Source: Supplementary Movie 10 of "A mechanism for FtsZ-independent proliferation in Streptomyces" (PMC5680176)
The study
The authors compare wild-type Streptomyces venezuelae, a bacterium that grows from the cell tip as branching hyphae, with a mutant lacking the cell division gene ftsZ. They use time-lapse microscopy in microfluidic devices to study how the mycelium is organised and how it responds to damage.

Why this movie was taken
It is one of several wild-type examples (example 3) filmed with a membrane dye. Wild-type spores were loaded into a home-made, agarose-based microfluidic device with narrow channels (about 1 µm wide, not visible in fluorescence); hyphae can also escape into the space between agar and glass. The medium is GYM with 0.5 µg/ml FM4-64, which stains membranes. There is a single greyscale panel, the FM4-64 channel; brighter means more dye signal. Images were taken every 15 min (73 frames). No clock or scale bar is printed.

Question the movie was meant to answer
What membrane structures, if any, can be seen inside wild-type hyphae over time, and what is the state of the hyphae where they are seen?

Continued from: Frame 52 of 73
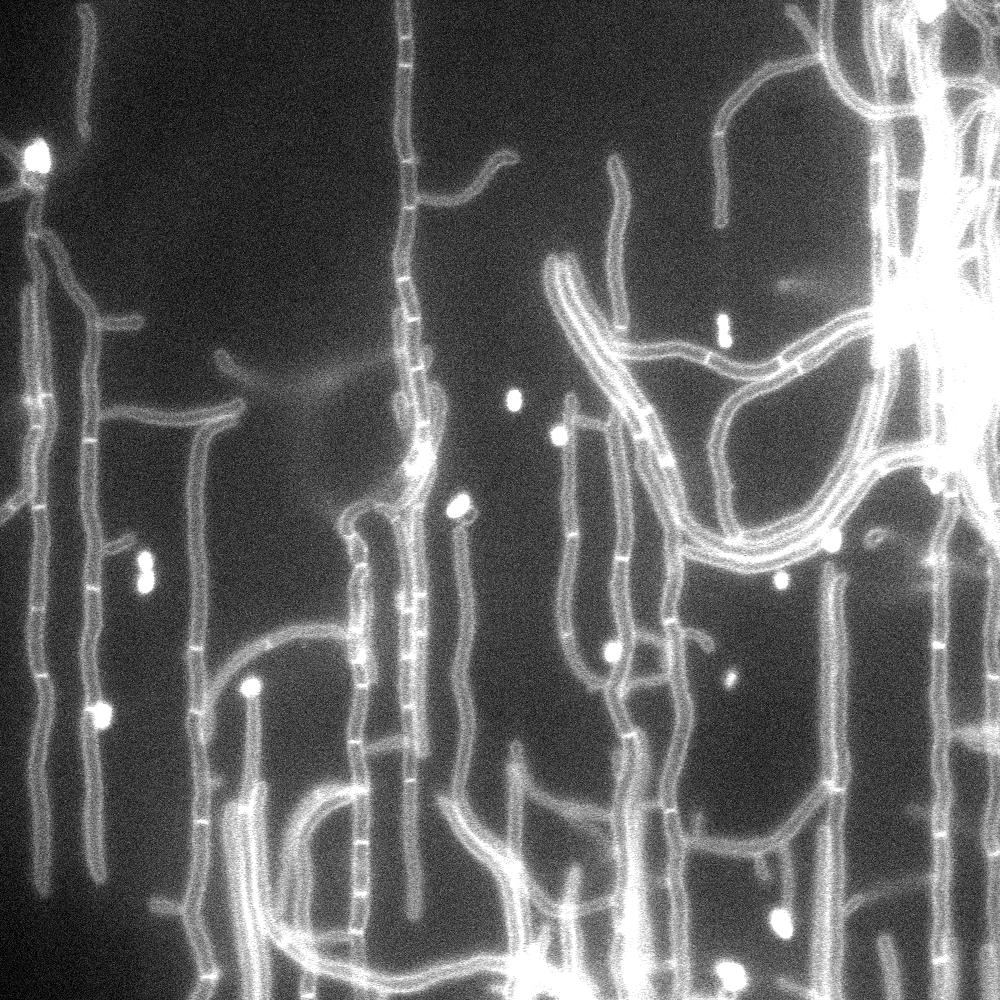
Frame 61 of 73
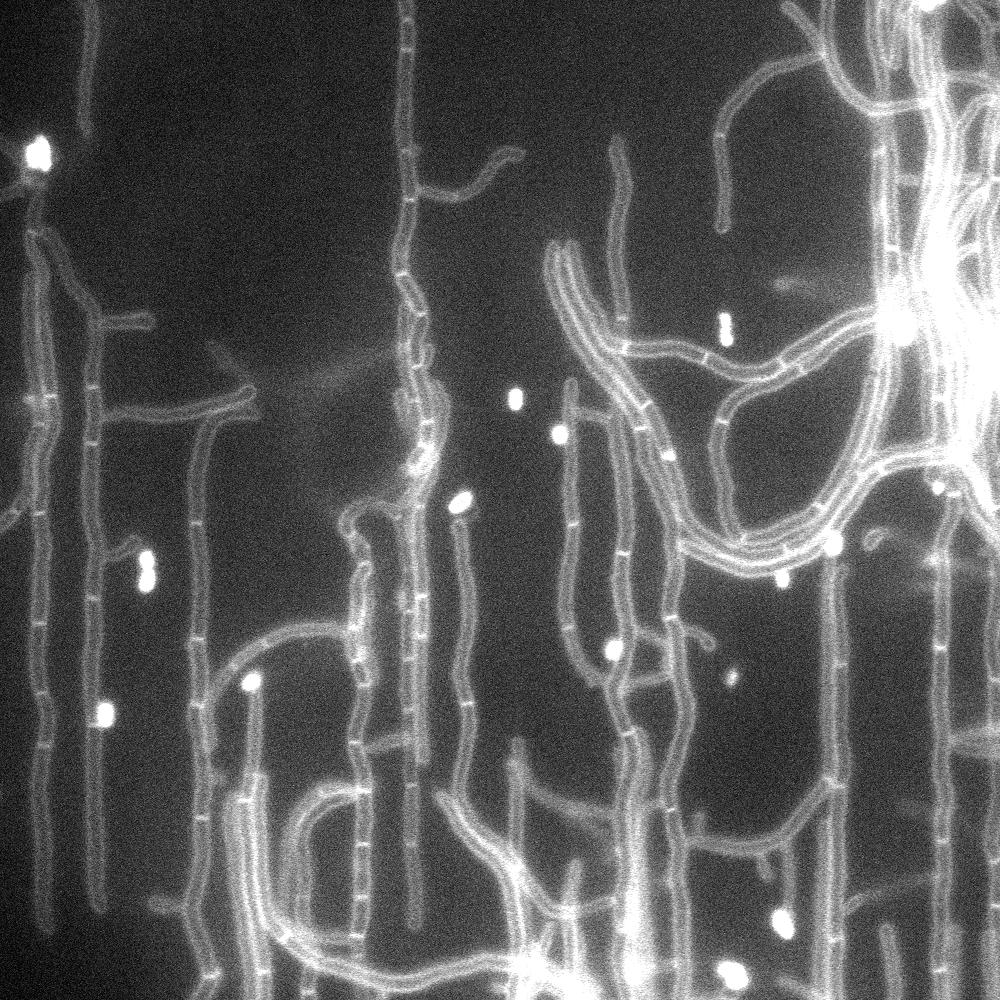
Septation now outpaces extension: the mycelium keeps partitioning existing hyphae while its tips slow markedly. The leftmost tip advanced only about two hypha-widths in 2.25 hours, and the central lower tip barely moved. New transverse FM4-64 bands, probably septa, have formed along both left hyphae, across the previously undivided hypha below the central spore, and in the curved branch near the dense cluster, where the band sharpened early. Limited nutrients, light or dye stress could explain the slowing.

The older compartments continue to lengthen. Septa shift outward along their hyphae, more so toward the tips, and the distance between the same pairs of septa grows by about 4–7% on both left hyphae and the central upper arm, although a loose spore beside them did not move. Because the spacing itself changes, simple sliding in the channels cannot explain it; turgor stretch or slow lateral-wall growth could. The central segment has also kinked more at its septa, as expected if lengthening compartments have no room to extend.

The thick bright patch in the hyphal bundle persists in one place while its neighbours dim, perhaps closely spaced septa or a small membrane accumulation. Elsewhere the resolvable lumens contain only thin bands, and the hyphae look intact.

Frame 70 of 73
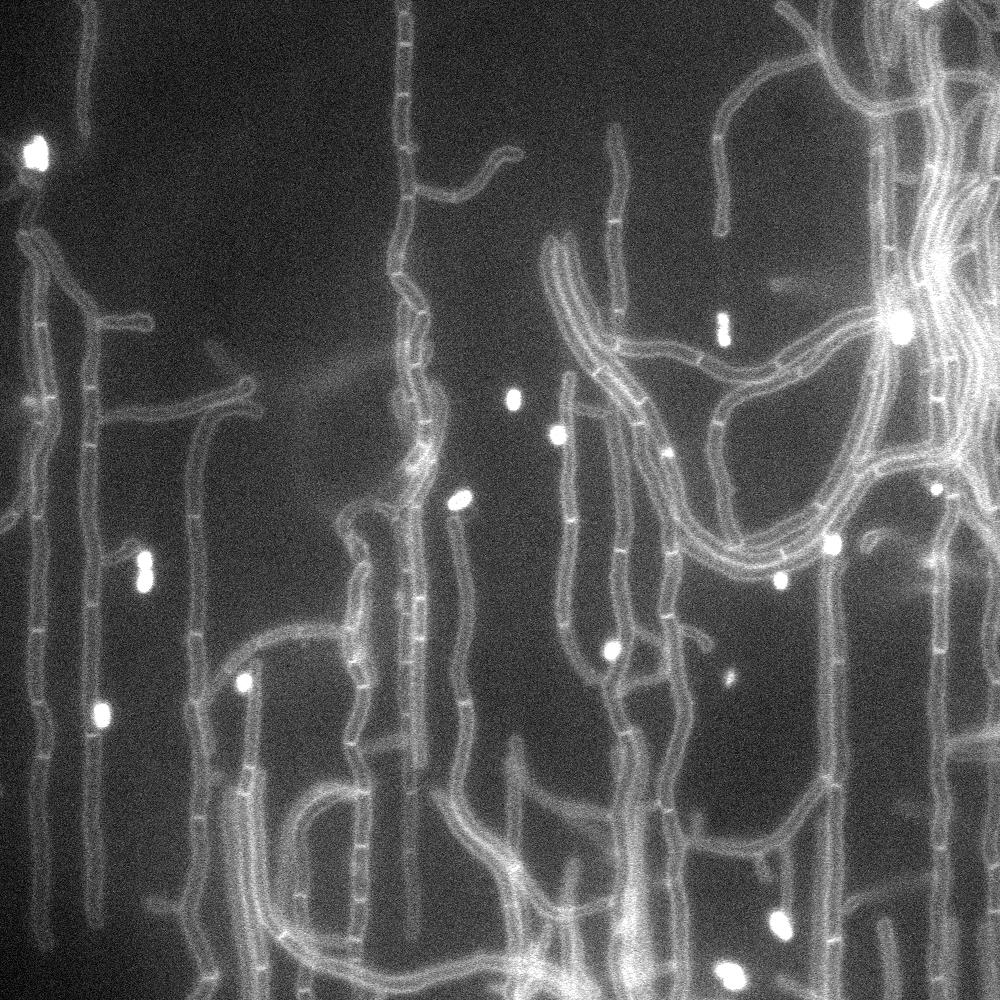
Septation continues in hyphae that have almost stopped lengthening. The leftmost and central lower tips advance less than one hypha-width in 2.25 hours, slower still than before. Meanwhile a sharp FM4-64 band, probably an FtsZ-dependent septum, divides the upright branch left of the dense bundle by mid-interval and then persists. Other new bands cross one of the paired curved hyphae beside it, the upper part of the leftmost hypha and the central upper arm. Compartments are therefore still being cut from existing length, and membrane and wall synthesis probably continue at these sites despite poor tip extension.

Growth has not ceased everywhere: at lower left, a hypha that abutted a spore has pushed it aside and extended slightly past it.

The dense bundle has dimmed, probably through bleaching or dye depletion, and now resolves into separate hyphae with intact side walls and thin bands. I see no extensive internal membrane assembly there or evident collapse, so overlap explains much of the earlier brightness.

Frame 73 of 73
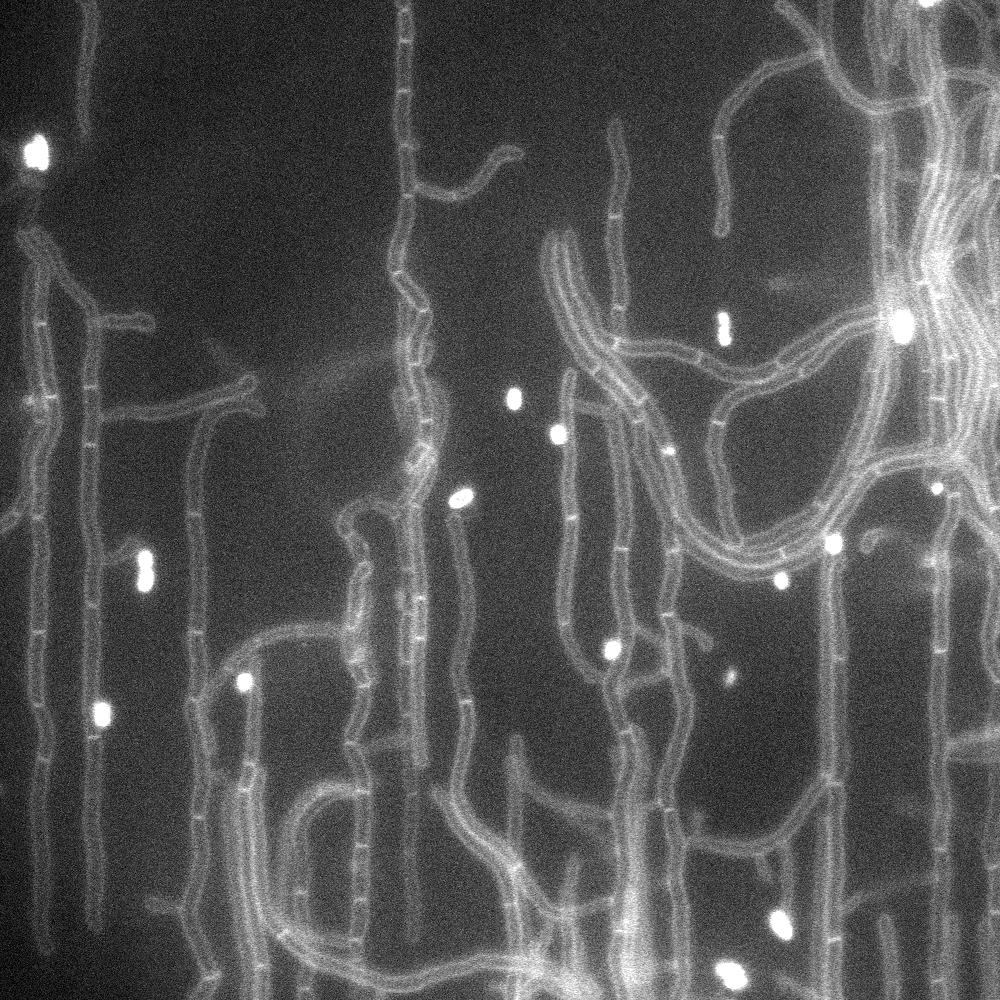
The mycelium is close to a standstill: over these last 45 minutes, the leftmost and upright hyphae's tips gain only a small fraction of a hypha-width. Part of even that advance may not be tip growth. Along both hyphae, the outer cross-bands shift outward with the tip, more so farther out, while nearby spores stay put. The older compartments are therefore probably still lengthening slightly, though these shifts are near the resolution limit. Two bands in the dense bundle have become distinct, probably new septa or septa emerging from dimming overlap.

Across the movie, resolvable internal membrane has taken the form of thin transverse bands in evenly wide, apparently intact hyphae, first while growing and later while slowing; the one thick patch in the curved bundle is the exception and remains unexplained. I called the bands FtsZ-dependent cross-walls, but FM4-64 reports membrane alone, so wall-free cross-membranes, known from *S. coelicolor* (PMC4990651), cannot be excluded. With no evident hyphal collapse, the movie does not test whether these bands seal off damage.

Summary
*Streptomyces* builds a mycelium by extending tips, adding tips through branching, then partitioning older length with cross-walls. The first germ tube appears at about 2.25 h, and only a minority of spores germinate by 4.5 h. A transverse FM4-64 band already crosses the oldest hypha, next to its spore, at 6 h. By 6.75 h germlings have lengthened and begun branching. Visible hyphal length, including hyphae entering the field, doubles roughly every 1.3 h until about 10.5 h and then nearly plateaus. Tips slow sharply from 10.5–11 h; by 12.75 h bands subdivide previously undivided hyphae, and septation continues to 18 h though extension nearly stops. Depletion, light, dye or confinement could cause the slowing. The bands are probably FtsZ-dependent septa, which would keep multigenomic compartments connected in one filament while limiting the spread of damage; in *S. venezuelae*, hyphae without cross-walls are prone to lysis (PMC8748795).

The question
Wild-type hyphae contain thin, mostly straight transverse membranes, usually several hypha-widths apart. They appear in intact hyphae with advancing tips (from frame 25) and persist and increase in number as growth slows (frames 61 and 73). I resolve no vesicles, extensive networks or large irregular assemblies; one compact thick patch persists in the curved bundle, the kinked central segment has closely spaced, oblique bands, and the dense bundle was long unreadable. No isolated hypha suddenly fills with dye, whereas hyphae do so in a companion wild-type movie, where the bright fill stops short of neighbouring compartments. The movie therefore answers partly: cross-bands accompany normal growth and later slowing, but FM4-64 cannot separate walled septa from wall-free membranes, and no clear damage occurs here to test sealing.

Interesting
1. Older compartments lengthen. Between 12.75 and 18 h the spacing between the same septa grows by about 9–11% on both left hyphae and the central upper arm, and by about 4% from 15 h, while a nearby spore stays put. From 15 h the outermost septum's shift is about two-thirds of the leftmost tip's small advance. This could be turgor stretch or lateral-wall synthesis. Lengthening is fairly sure, its cause is not; test with pulse-labelled fluorescent D-amino acids and osmotic shifts.

2. The old stem at the left cluster fades. It dims in step with its daughter hyphae until about 16 h and is selectively fainter only in the last two hours, as the branch point folds. Tilting out of focus is the likelier reading; loss of the founding compartment is possible. Low confidence; test with z-stacks, a death dye and cytoplasmic GFP.

3. The central hypha zigzags, bending near its septa, and segments lie side by side. Lengthening compartments under confinement may buckle at septa, or hyphae may partly separate there. Kinking is clear and progressive, its cause uncertain; test with wider channels, an *ftsZ* mutant, and photobleaching of cytoplasmic GFP across kinks.

